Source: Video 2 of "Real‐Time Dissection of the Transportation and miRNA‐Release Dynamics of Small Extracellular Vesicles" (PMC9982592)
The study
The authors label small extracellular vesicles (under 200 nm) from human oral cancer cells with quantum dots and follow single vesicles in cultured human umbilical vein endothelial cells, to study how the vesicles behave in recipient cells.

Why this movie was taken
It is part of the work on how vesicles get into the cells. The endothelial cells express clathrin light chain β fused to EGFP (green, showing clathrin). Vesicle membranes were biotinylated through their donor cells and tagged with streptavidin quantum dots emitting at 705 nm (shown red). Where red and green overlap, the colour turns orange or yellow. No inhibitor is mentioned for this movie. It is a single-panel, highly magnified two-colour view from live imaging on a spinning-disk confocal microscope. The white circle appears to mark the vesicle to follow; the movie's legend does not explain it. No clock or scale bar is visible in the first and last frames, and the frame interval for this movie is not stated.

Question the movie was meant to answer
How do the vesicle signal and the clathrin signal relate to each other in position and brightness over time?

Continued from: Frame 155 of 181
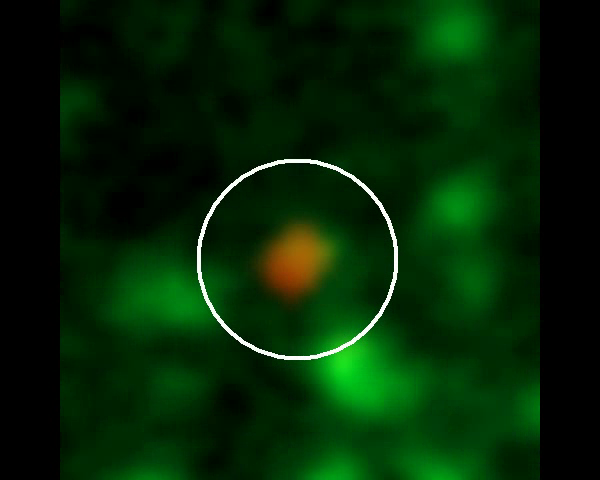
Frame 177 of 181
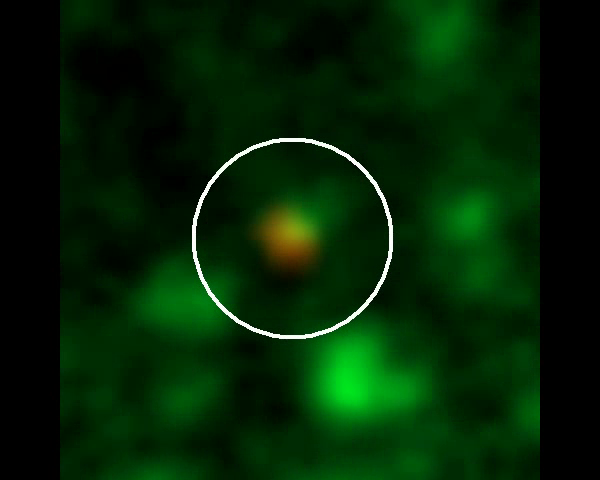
The circled vesicle withdraws from the second vesicle's clathrin, and its clathrin partner goes with it, which strengthens the case for a real association. The vesicle moves away early, hovers, makes a brief excursion back about halfway, then takes another step away at the end. The clathrin spot stays on the same flank throughout, lags during the excursion, and overlaps more of the vesicle than at any time before; at the end its strongest overlap comes close to the vesicle's centre. The end nearest the second vesicle's clathrin stays clathrin-poor.

A small coat, or a clathrin-bearing endosome holding the vesicle, would both travel like this. The spot itself does not brighten steadily; part of the greater overlap arises because it lies closer and because the quantum-dot image shrinks and dims. Clathrin is therefore being drawn onto the vesicle's side rather than clearly accumulating.

The second vesicle's quantum-dot signal shows only a few faint flashes, then none in the last part of the interval, while its clathrin persists and ends as a bright main body with a side lobe. The flashes fit blinking or a vesicle near the edge of focus; departure after the last flash remains possible. The neighbouring assembly condenses slightly toward the vesicle without reaching it.

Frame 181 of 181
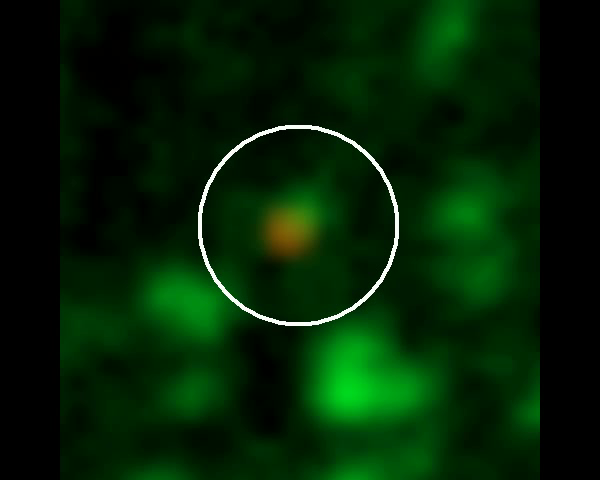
The circled vesicle ends the movie with its clathrin spot still attached and still to one side. It hovers with only small shifts while the clathrin stays on the flank away from the neighbouring assembly. Overlap dips, then recovers by the end, so the near-central position I noted last was momentary but the close association was not. The quantum-dot signal recovers briefly before dimming again to its weakest, part of a long decline on which blinking is superimposed; loss of focus or bleaching is likelier than loss of vesicle membrane, because the image stays round and in place.

Over the movie, the vesicle first wandered past existing coats, then acquired a clathrin spot that stayed, moved with it and came to overlap about half of it. That is recruitment or capture of clathrin, as the early part of coated uptake predicts. The later part, in which clathrin is lost while the vesicle persists, has not happened by the last frame, so a slow or incomplete pit and an endosome with a clathrin patch both remain possible. The second vesicle stays undetectable while its two-lobed clathrin persists.

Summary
Endothelial cells can internalise vesicles through clathrin: in other mammalian cells, adaptors recruit clathrin, a pit forms and pinches off, and the coat is lost within seconds. The frame interval is unknown, so times here are frame numbers.

At frame 1 the circled tumour-cell vesicle has no clathrin of its own and lies beside an existing assembly. Through about frame 84 it repeatedly approaches and leaves that assembly without capture, probably because it is loosely confined at the membrane or inside a small endosome. It carries a weak clathrin signal around frames 16–26, which is lost by about 40. From about frame 94 a distinct clathrin spot appears on its flank, stays to the end and moves with it, while the vesicle's roaming shrinks to a fraction of its early range. The spot draws closer, overlapping about half the vesicle by 166–181, but never centres on it for long. A second vesicle overlaps strong clathrin from the start; its quantum-dot signal fades, flashes faintly, and is last seen near 169, while the clathrin there enlarges and brightens.

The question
The movie answers the question in part. Before about frame 94 the two signals are mostly independent, with edge contacts and one weak, brief overlap. Afterwards they are coupled in position: the spot follows the vesicle's excursions (110–122, 155–181), as other clathrin structures do not. They are not coupled in brightness: clathrin steps up and then holds, while the quantum-dot signal declines to about a quarter of its starting total. The movie therefore shows clathrin gathering at, or capturing, a vesicle. It shows neither enclosure nor the loss of clathrin around a persisting vesicle, so internalisation and uncoating remain unproven. Quantum-dot spill-over into the clathrin channel explains the signal over the vesicle at frame 1, but not the later spot.

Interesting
First, the vesicle slows as clathrin settles on it. Dengue particles likewise diffuse, join a mostly pre-existing pit and slow down, with clathrin lasting about 83 s (PMC2592694), and a large virus can enter through a partly coated, slower pit (PMC2667253). A one-sided, persistent spot would fit a partial pit or an endosome with a clathrin patch. I am confident in the pairing, less in its nature; small vesicles from other tumour cells were not enriched in clathrin pits (PMC11903687). Imaging AP2, dynamin and Rab5 with the vesicle, plus a surface-accessibility quench, would separate these.

Second, clathrin at the second vesicle's site outlasts the quantum-dot signal and enlarges. A long-lived plaque or endosome might hold cargo and release it. Confidence is low, because the other quantum-dot spots in the field also fade and the last flashes are faint, suggesting bleaching, blinking or focus drift. A second membrane label and volumetric imaging would test departure.

Third, a clathrin-bearing body arrives beside a distant spot near frame 80, travels around the vesicle by frame 110, then fades by 115. It could be an endosome or carrier on microtubules. Confidence is moderate for the movement, low for the identity. Faster three-dimensional tracking with endosomal markers, with and without nocodazole, would test this.

